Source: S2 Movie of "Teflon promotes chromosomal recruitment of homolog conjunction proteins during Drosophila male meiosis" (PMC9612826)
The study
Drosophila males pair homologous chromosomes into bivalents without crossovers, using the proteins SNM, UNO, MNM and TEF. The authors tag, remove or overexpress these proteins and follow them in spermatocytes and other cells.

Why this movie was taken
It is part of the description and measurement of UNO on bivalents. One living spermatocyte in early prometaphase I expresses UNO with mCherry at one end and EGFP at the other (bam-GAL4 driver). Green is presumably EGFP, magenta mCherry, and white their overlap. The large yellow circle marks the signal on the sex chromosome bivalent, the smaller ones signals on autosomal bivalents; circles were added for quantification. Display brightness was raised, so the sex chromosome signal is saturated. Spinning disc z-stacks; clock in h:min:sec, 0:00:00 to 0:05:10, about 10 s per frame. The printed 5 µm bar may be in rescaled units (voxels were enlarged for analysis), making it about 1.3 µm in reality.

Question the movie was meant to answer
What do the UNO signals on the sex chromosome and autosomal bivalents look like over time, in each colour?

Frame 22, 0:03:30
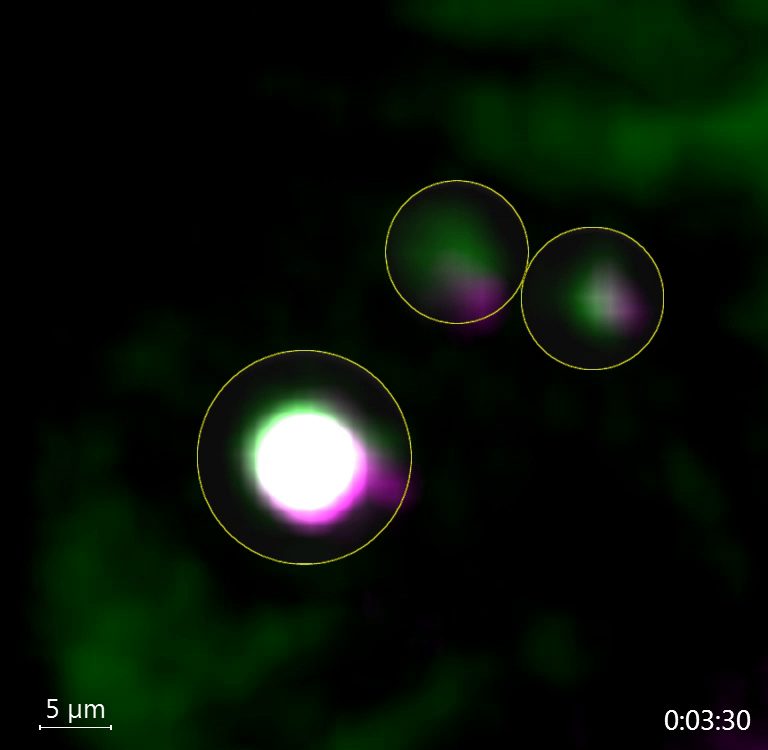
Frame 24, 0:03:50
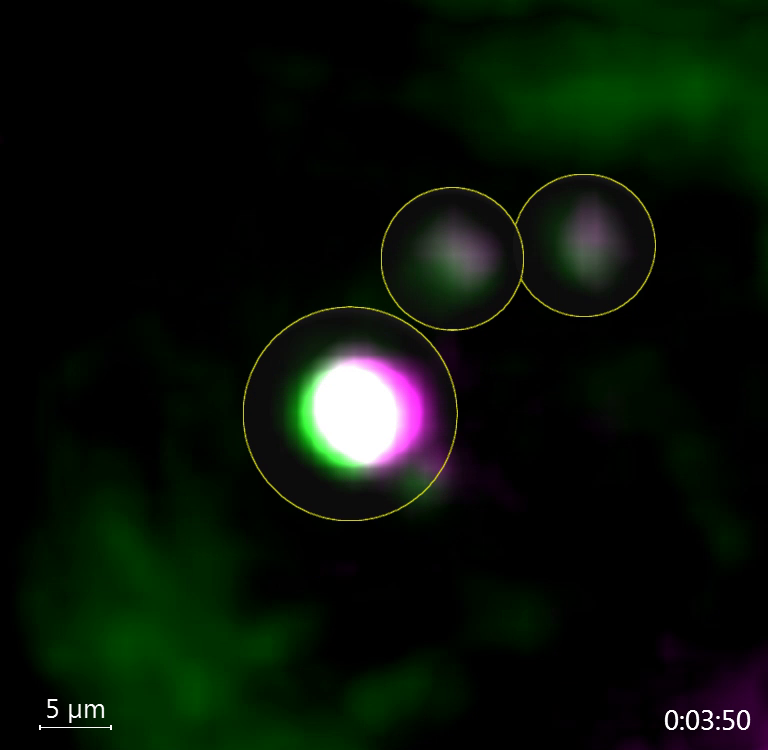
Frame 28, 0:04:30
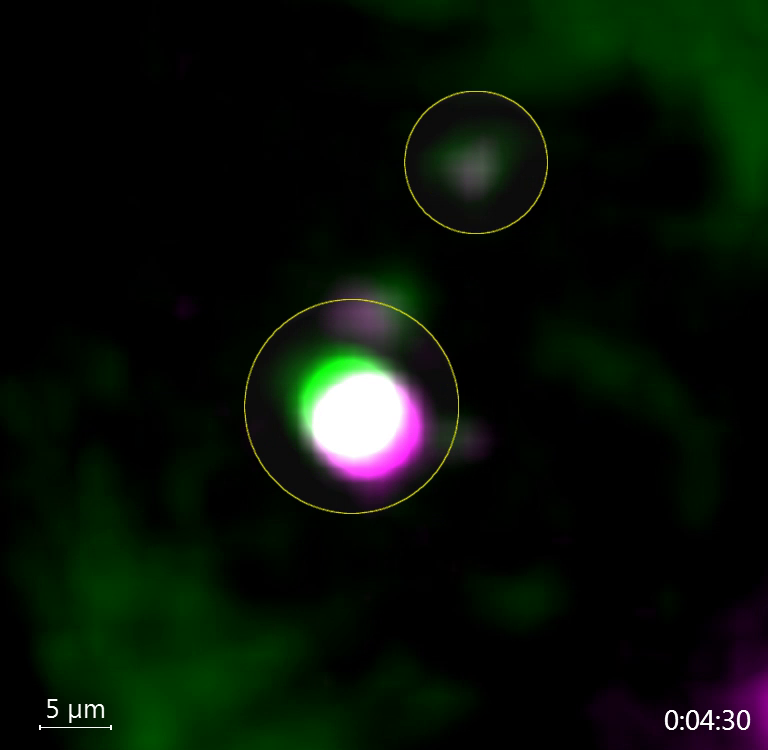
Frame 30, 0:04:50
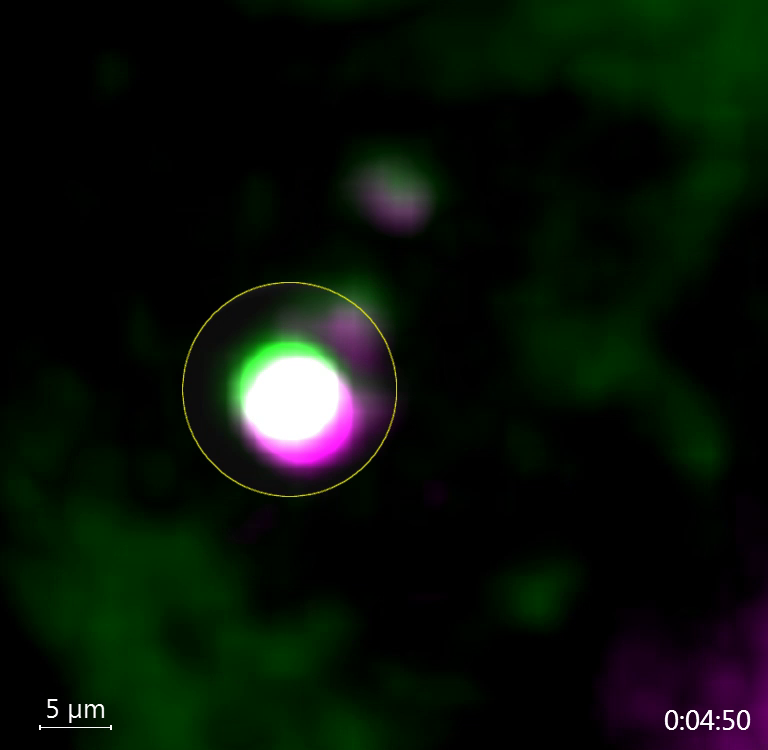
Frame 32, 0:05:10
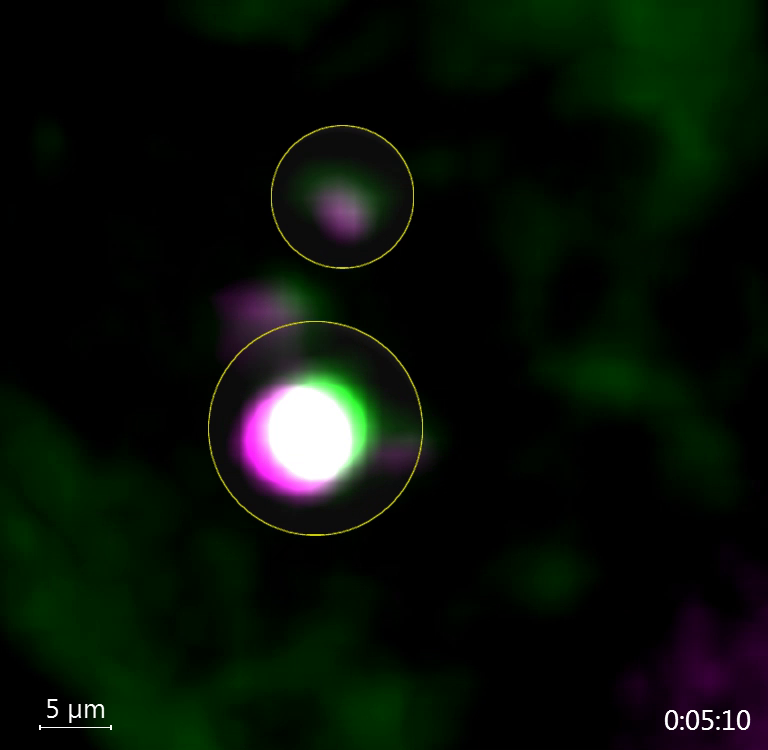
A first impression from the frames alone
Small UNO site extends and retracts as if on a flexible tether. The small site stands off in frames 28-29, is drawn against the body in frame 30 and extends again in frames 31-32, with faint signal often filling the gap. It follows the sex bivalent's back-and-forth moves rather than keeping its own course. Drosophila males carry a small chromosome 4 that often lies near the sex chromosomes, so it could be that bivalent; it could also be an extended X-Y domain. Following plus variable distance suggests an elastic connection, but shared spindle motion and depth changes could mimic it.

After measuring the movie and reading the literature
Chromosome 4 spot travels with sex chromosome pair
In the one living fly sperm-forming cell filmed, a faint spot that the authors label chromosome 4 stays about 1.3 to 1.9 micrometres (in projection) from the bright sex-chromosome spot and largely moves with it for two minutes, but an elastic tether is not shown and the one test of lag came out against it.

Fly males hold homologous chromosomes together with UNO and its partners. A bright UNO spot marks the sex chromosome pair and weak ones mark autosomes. The first reader noticed a faint spot beside the sex chromosomes that seemed to stretch and retract as if tethered.

A tether is not shown. An elastic link that lags should shorten when the body moves towards the spot; the correlation was positive or absent. Depth, many cells and a cut cannot be tested here.

The spot is real: both separately recorded colours show it. In this one cell its projected distance runs from 1.3 to 1.9 µm, farthest in frames 28-29, close in 30-31, far again in 32. The change exceeds fitting noise (s.d. 0.20 against 0.05 µm).

It also largely follows the sex chromosomes. Over 12 steps its movement regresses on theirs with slope 0.97 (0.76-1.20), whereas the two large autosomes give 0.16 and 0.28. Planted synthetic spots returned their true slopes. Adding frames 17-19 lowers the slope to 0.77, and in those frames the spot swings round the body, so it is not rigidly fixed.

The gap between spot and body is brighter than my two-spot blur model in 10 of 11 channel-frames. That supports the reader's remark about faint signal, but optical tails or movement during a stack could produce it, and no thread is resolved.

The paper names the spot: Fig 3E prints what matches frame 23 and labels it '4'. Chromosome 4 often shares the sex chromosomes' territory, in 72.1% of late spermatocytes. There is no DNA label in this movie, so a sex chromosome subdomain remains possible.

Why they move together is untested. Shared local motion is the likeliest cause; the autosome that came close is too few steps to rule it out. In the tef mutant of S1 chromosome 4 begins nearby and then leaves, against an obligatory lasting link, though losing tef might matter. S3, S4 and S5 cannot test it.

What remains is modest: in 1 of 1 cell, a known closeness persists as coordinated movement in early prometaphase I, when the nearest paper says condensation separates the two (PMC9359577). The passages read do not describe this movement. The deciding test is 3D distance between chromosome 4 and X/Y centromeres in many wild-type cells, for example in kinetochore tracks like those of PMC5957430: a link predicts correlated steps and a distance ceiling that large autosomes lack.

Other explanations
1. Shared local flow or spindle motion without a link (about 40%, the likeliest cause of co-movement). For: neighbours; chr4 leaves XY in S1. The control is weak: when Aa is also close (2.2-3.0 µm), it gives 0.01 but with an interval of -0.54 to 2.02 on 5 steps, and the satellite on the same steps gives 1.00 (-0.05 to 1.49). It does not exclude this rival.
2. Rigid or stiff attachment seen at changing tilt (about 25%). For: slope near 1, no lag; about 48 degrees of tilt turns 1.93 into 1.29 µm. Against: the spot's direction swings by roughly 90 degrees or more in frames 17-24, so the whole would have to rotate.
3. XY subdomain such as a stray rDNA/UNO patch (about 15-20%). For: emerges as a bulge, gap signal. Against: authors label it chr4, and their S3-stage chr4 focus is separate.
4. Channel delay or saturation artefact (under 5%): each channel shows it alone.
5. Fitting bias towards following (about 5%): synthetic spots recover their slopes, but real shoulders are harder to fit (magenta R2 0.50-0.96).

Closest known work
Nearest: PMC9359577 (opened): chr4 close to the chrXY territory in 72.1% of S5/6 spermatocytes (n = 48). Same neighbours; differs in being interphase, and says condensation at NEBD separates them. Left as new: in 1 cell, step-for-step movement after that point.
PMC5957430 (opened): kinetochore tracks of all bivalents in meiosis I, chr4 and XY identified; no chr4-XY co-movement in the passages read.
PMC7529252 (opened): weak UNO-EGFP dots on autosomal bivalents; no chr4-XY distance in the passages read.
PMC9767379 (opened): one or two SUM dots per autosomal bivalent; no chr4-XY motion in the passages read.
PMC2615114 (opened): heterochromatic threads join moving achiasmate homologs in fly oocytes; same idea, but homologs, females and visible threads.
PMC7405647, PMC10435969 (not opened, abstracts only): elastic tethers between separating anaphase chromosomes of crane flies; different stage and partners.

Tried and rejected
Against my reading: lag correlation has the wrong sign or none; slope drops to 0.77 with frames 17-19; the close-range Aa control is uninformative; S1 shows chr4 leaving XY. S1 green peaks, matched by eye to frames, put the chr4 centromeres roughly 2-3.5 µm from the MNM dot at first and about 5 µm by 6.7 min; tef mutant.
Corrected: an earlier reading of spot peaks of 54-58 in frames 28-29 included the drawn circle; masked values are 43-46 in green. 'Gap is just blur' was withdrawn after the two-source model.
Rejected methods: peak picking caught the body's shoulder and the circle; first fit crashed. S4, S5 and S3 do not test the claim.

